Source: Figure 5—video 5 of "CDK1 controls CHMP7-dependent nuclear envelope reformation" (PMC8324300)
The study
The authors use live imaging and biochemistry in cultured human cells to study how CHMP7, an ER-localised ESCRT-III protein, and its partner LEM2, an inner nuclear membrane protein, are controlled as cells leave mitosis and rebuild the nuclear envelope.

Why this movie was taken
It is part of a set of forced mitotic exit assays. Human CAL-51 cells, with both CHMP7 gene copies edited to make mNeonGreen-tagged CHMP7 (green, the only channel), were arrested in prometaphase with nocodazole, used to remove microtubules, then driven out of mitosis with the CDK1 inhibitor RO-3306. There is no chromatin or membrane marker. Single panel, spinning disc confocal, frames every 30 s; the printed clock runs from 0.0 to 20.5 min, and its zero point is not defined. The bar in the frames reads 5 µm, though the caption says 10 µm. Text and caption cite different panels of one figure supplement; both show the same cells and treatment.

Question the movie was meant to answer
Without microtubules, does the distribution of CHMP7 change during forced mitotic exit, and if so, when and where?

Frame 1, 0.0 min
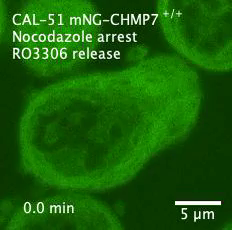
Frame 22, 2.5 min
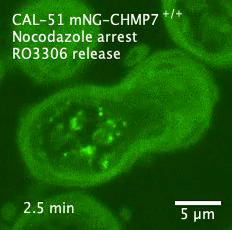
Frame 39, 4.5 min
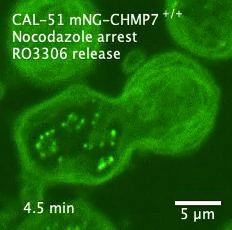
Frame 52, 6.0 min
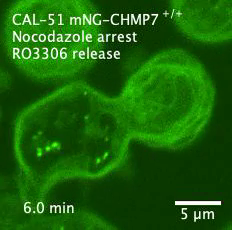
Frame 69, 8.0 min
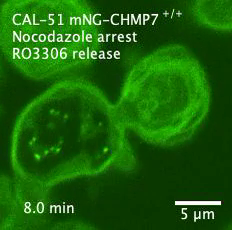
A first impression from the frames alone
CHMP7 recruitment has two phases: a fast outer rim, then slow rings of foci around pre-existing internal islands. Seen: CHMP7 outlines the outer chromatin edge at 1.0-1.5 min, and that rim is mostly gone by 2.5 min. The paler islands inside the mass, faintly visible from 0.0 min, carry no bright CHMP7 during the rim phase. They then become patches and rings of foci: the upper ring by 3.0 min and the far-end ring only by 4.0-4.5 min. Known: CHMP7 acts at holes left in the reforming envelope. Inference: the outer surface may be handled within about a minute, while membrane or cytoplasm trapped between chromosomes forms a second, slower class of site that needs no microtubules. Treating all foci as one population would blur two kinetics. A focal shift from mid-plane to a grazing section is the main alternative.

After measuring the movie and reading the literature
Membrane-sealing protein sweeps from chromosome rim to interior
In both microtubule-free cells that could be followed as they were forced out of division, the sealing protein CHMP7 first outlined the chromosome mass and, within one to two minutes, left most of the rim and gathered inside it, an order the authors already describe for cells that still have a spindle.

When a human cell leaves mitosis, CHMP7 gathers briefly on the new nuclear envelope with LEM2, where ESCRT-III is thought to close holes. The first reader proposed that without microtubules this happens twice: a quick outer rim, then slower rings around pockets inside the chromosome mass. The deciding tests, z-stacks and chromatin, ER or LEM2 markers in the same cell, cannot be run on these files.

The sequence itself is seen. The movie has 42 distinct time points. At 1.0-1.5 min, 91-94% of bright CHMP7 lies at the outer chromatin edge; at 3.0 min, 22%. Two of three islands, visible from the start, gain foci only at 2.5 and 3.0 min, about 1.5 min after the nearest rim; the right island is not cleanly later. The phases are not clean. The rim spreads from the furrow side at 0.5 min to the far side at 1.5 min, a lower-right edge patch persists to about 8 min, and the edge share climbs back to 65-67% by 5.0-5.5 min.

The order repeats in 3 of 3 other cells measured, one nocodazole and two STLC, with two more STLC cells agreeing by eye. Bright signal starts outside the dark chromatin band and ends inside it: in STLC cell B, 42.7 px against a trough at 26, then 30.2 against 34. Against this, that cell's mean radius returns to trough level at 19-19.5 min.

A stage focus jump is unlikely, as neighbours are steady across the switch. Movement of the cell itself matters later: the upper ring fades and returns, and other movies plainly change plane. Inward folding of the first rim is not excluded.

The best reading is one outside-in wave. For STLC cells the paper says so: spindle-distal to spindle-engaged face. For nocodazole it reports assembly around the perimeter and furrow-first spread, and its figure supplement shows this very cell with internal rings. A review describes the same order for core envelope proteins, around the whole mass and then concentrated in the core.

What is left is modest: in 2 of 2 scoreable nocodazole cells, the inner step also occurs, so it may not need a spindle-engaged face. Two classes of site, holes and trapped membrane remain inference. Fast z-stacks with the missing markers, scoring outer and inner surfaces separately in both drugs, would decide.

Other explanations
1. Focus shift from mid-plane to grazing section, about 12% as the main cause. Against: neighbours do not jump across 1.5-3.0 min (upper-left cell correlation 0.94-0.97, mean 94-97; lower-left 0.89-0.95); chromatin and islands stay in view; 3 of 3 other measured cells agree. For: the right lobe of the cell itself changes (correlation 0.75-0.89), the upper ring vanishes and returns, lower-left neighbour correlation falls to 0.78-0.84 at 3.5-5 min, and other movies plainly change plane (chromatin appears from nothing over 0-2.5 min in video 4; it vanishes and returns in STLC B and C).
2. Inward carriage of the first rim as chromatin compacts or folds, about 15%. For: the rim is lobed at 1.5-2.0 min and the right and lower patches adjoin it; the bright ring shrinks smoothly in STLC A. Against: the upper and far islands gain foci while separate from the rim in this plane; in STLC B the dark band stays while signal moves from outside to inside it. Connection out of plane is not excluded. Not tested with a chromatin marker.
3. Two distinct site classes, about 10%, in addition to the wave. For: internal foci outlast most of the rim. Against: persistent edge patch, graded onset, lifetimes confounded by focus.
4. Bleaching, saturation or codec artefact, under 2%: signal falls and rises at different places in the same frames; repeats were removed.

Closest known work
PMC8324300 (source, opened in passages) is nearest: the same wave with a spindle, and furrow-to-rest spread without one. What is left: the rim-then-interior order stated and measured in 2 nocodazole cells.
PMC7289584 (review, opened in passages) is the nearest other paper: core envelope proteins such as BAF and emerin first surround the whole chromosome mass, then concentrate in the core; one model extends the nascent envelope from periphery to core; BAF keeps membrane out of the spaces between chromosomes. Same order; differs: spindle present, not CHMP7.
PMC6286407 (CC2D1B and ESCRT-III timing, opened in passages): timing per nucleus; no outer/inner order in the passages seen.
PMC5069351 (CHMP7 membrane binding, opened in passages): telophase envelope recruitment; no order or nocodazole in the passages seen.
PMC10668030 (CHMP-7 and BAF-LEM in worm; search result only): hole closure around spindle microtubules.
PMC5358359 and PMC4471131 were not available, so not checked.

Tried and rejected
Cell-area focus proxy failed because touching cells merged in the mask; replaced by neighbour-cell correlations. The trough radius fails when bright signal covers the chromatin band (5 or 47 px), so only unmasked times are used. Chromatin outlines and cell centres were placed by hand. Late lifetimes were not compared because the upper ring fades and returns. STLC C and D were not measured. The upper-right neighbour in the main movie was not scored: no rim phase is seen.

